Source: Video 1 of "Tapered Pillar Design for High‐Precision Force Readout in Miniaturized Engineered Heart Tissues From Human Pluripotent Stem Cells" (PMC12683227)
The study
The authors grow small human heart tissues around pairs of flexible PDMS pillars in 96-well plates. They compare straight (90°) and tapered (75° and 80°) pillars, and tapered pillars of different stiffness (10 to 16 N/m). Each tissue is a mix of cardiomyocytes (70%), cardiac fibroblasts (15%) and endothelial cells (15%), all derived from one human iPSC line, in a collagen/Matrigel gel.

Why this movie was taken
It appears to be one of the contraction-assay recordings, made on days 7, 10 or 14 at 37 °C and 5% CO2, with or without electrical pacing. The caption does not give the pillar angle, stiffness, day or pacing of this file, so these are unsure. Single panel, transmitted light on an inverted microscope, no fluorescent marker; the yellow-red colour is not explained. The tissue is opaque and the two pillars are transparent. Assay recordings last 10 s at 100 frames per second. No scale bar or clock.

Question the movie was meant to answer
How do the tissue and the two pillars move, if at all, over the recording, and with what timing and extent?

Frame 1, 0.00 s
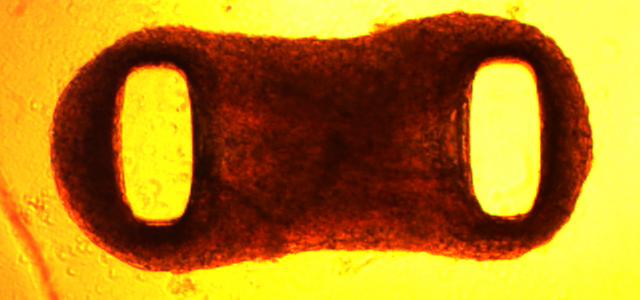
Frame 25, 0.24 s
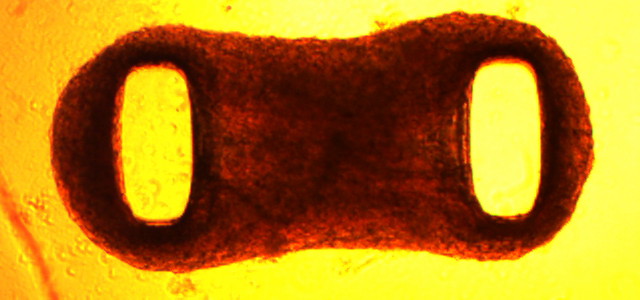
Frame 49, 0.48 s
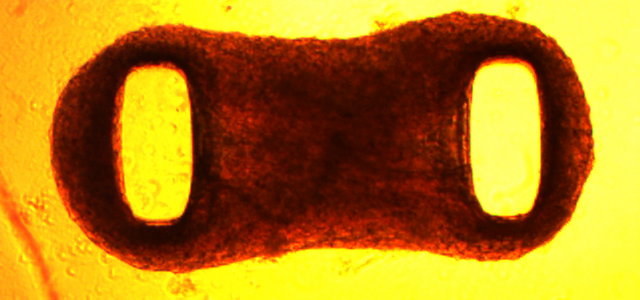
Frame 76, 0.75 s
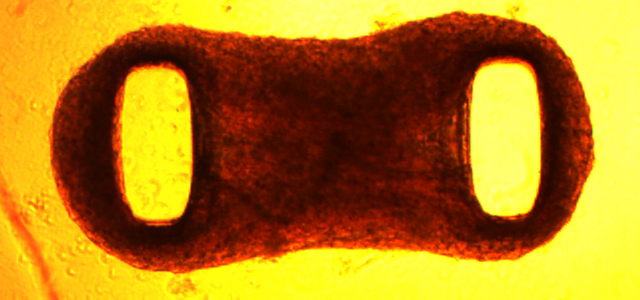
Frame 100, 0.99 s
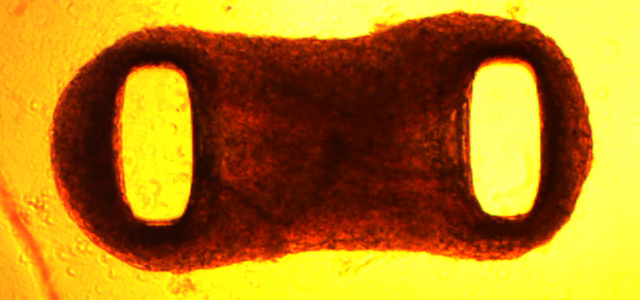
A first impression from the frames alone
The central muscle shortens about 2% while its anchors close by only about 0.14%. Seen and measured in the notes: in each beat, texture on both sides of the waist slides toward the middle several times farther than the pillars move. The tissue next to the pillars must therefore lengthen during systole. Inference: the collars may be compliant, cell-poor or poorly aligned links in series with the muscle. Pillar-based force would still report the tension reaching the anchor, but muscle shortening and shortening velocity would be badly underestimated. The centre would also work more nearly at low load than the pillar stiffness suggests. Alternatives are a pillar imaged near its stiff base while the tissue sits higher, or different depths overlaid in one projection.

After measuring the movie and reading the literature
Mid-tissue shortens ten times more than anchors
In every beat measured in one movie, the middle of a lab-grown heart tissue shortened by about 2% while the gap between its two posts closed by only 0.15-0.2%; a smaller mismatch appeared in all five other movies opened, and weak attachment at the posts' inner faces or a viewing-height effect could each explain it.

What could not be tested comes first: no movie has more than one focal height, and attachment was not imaged. The mismatch is seen; its cause is inferred.

In 9 of 9 beats tested in the main movie, waist texture converges by 1.3 px from the left and 2.2 px from the right, a shortening of 1.97 +/- 0.01%, while the gap between the pillars closes by 0.20%, or 0.16% by a second method. The tracker reads nothing between two relaxed sets and recovers synthetic contractions of 0.16% and 1.8% at waist and pillars. The first reader's numbers are close to right.

The picture of a stretched collar is less right. Displacement changes from pillar-like to full waist amplitude within 12-15 px at each inner flank, nearly a step for an 11 px window. Such a step appears on 6 of 8 sides profiled in four movies. In main, strain is highest on the midline, and the far ends and right flanks of the collar move inward by 1-1.6 px; the lower left flank does not. This fits a loop tightening around posts with its middle weakly held. The stained collars in the paper are cell-rich, which speaks against cell-poor collars, although they are other tissues.

A mismatch is present in 6 of 6 movies, but ten-fold only in main; the others range from 1.4 to about 5. The square-cornered pillars, probably the straight ones, show the least, which counts against inner-face detachment as the sole cause.

Viewing height is the serious rival. Debris within the openings, possibly near the bending tip, moves about twice as far as the edges in other1 and other8, less so in other5, and about equally in other7. Web outruns debris on 4 of 6 sides on rounded pillars, including main left (1.3 against 0.38 px), but not on other1 right or other8 left. A lever arm therefore explains part, perhaps all, on some sides.

The source paper reads contraction and work from pillars. It says inner-side adhesion is incomplete on straight pillars and that tapering eliminates the visible effect. The nearest paper, FORCETRACKER, describes the same cell-free zone, and strain-mapping work already notes that pillar tracking misses tissue deformation. What remains new is the beat-by-beat size of the mismatch here, and its place at the inner face.

Inferred consequence: pillar displacement should not be read as tissue shortening. Low load at the centre is not shown.

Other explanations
1. Viewing height or lever arm: the opening's edge is the narrow mid-height while tracked texture lies nearer the tip (about 35% as main cause; probably a contributor). For: debris in the opening moves 1.6-1.8 px in other1 against edges of 0.4-0.9 px, and 0.9 px in other8 against 0.3-0.5 px; web does not exceed debris on 2 of 6 sides; collar ends and flanks move 1-1.6 px in main; in the square-cornered movie the mismatch is small. Against: focus is stated to be mid-height, where the tissue sits; web exceeds debris on 4 of 6 sides; in main left debris moves 0.38 px and the flank outline -0.24 px. Debris height is unknown, debris ratio is only about 1.2-1.8 in other5 and about 1 in other7, and main's right pillar gave no debris measure, so this is not excluded.
2. Compliant, cell-poor or misaligned collars, the first reader's reading (about 10%). For: a steep local stretch would look the same. Against: near-step, not a broad stretch; stained collars in the paper are rich in nuclei and cTnT, though they are other tissues and alignment was not measured.
3. Tracking bias, focus change or display (under 5%): null, synthetic and 9-beat tests argue against it.

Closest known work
Nearest: PMC11825004 (FORCETRACKER, opened at passages), same group: a cell-free V-shape between tissue and rectangular pillars because tissue does not adhere completely to the inner side, treated as an image-analysis problem; no beat-by-beat mismatch in the passages read. PMC12683227 (source, opened): same effect on straight pillars, said to be gone on tapered ones; no tissue strain. PMC10965069 (MicroBundleCompute, opened at passages): full-field strain in cardiac microbundles, and the statement that pillar tracking does not necessarily capture the full mechanical behaviour; other platforms. PMC13492994 (opened at passages): heterogeneous strain metrics, fibroTUG platform. PMC12895230 (opened at passages): pillars give only global force; higher lateral stress beside pillars than at the centre. PMC11304080 (search listing only): pillar tracking. Left as new: the size of the waist-to-pillar mismatch in this device (1.4- to about 10-fold in 6 movies) and the near-step at the inner face on 6 of 8 sides.

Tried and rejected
Single-step dense Lucas-Kanade gave patchy fields because displacements approach the texture scale; replaced by phase-by-phase template tracking. Windows inside saturated openings return about zero and were not used as pillar motion. In other5, other6 and other7 the reference fell in systole, so arrows point outward; magnitudes only were used. No conversion to micrometres or force: no scale bar, and stiffness and angle of the file are unknown. Low load at the centre was not testable. Not run: fine step profiles in Videos 3 and 6, a fitted slope in Video 6, Videos 7 and 8, and any depth test (no focal series exists).

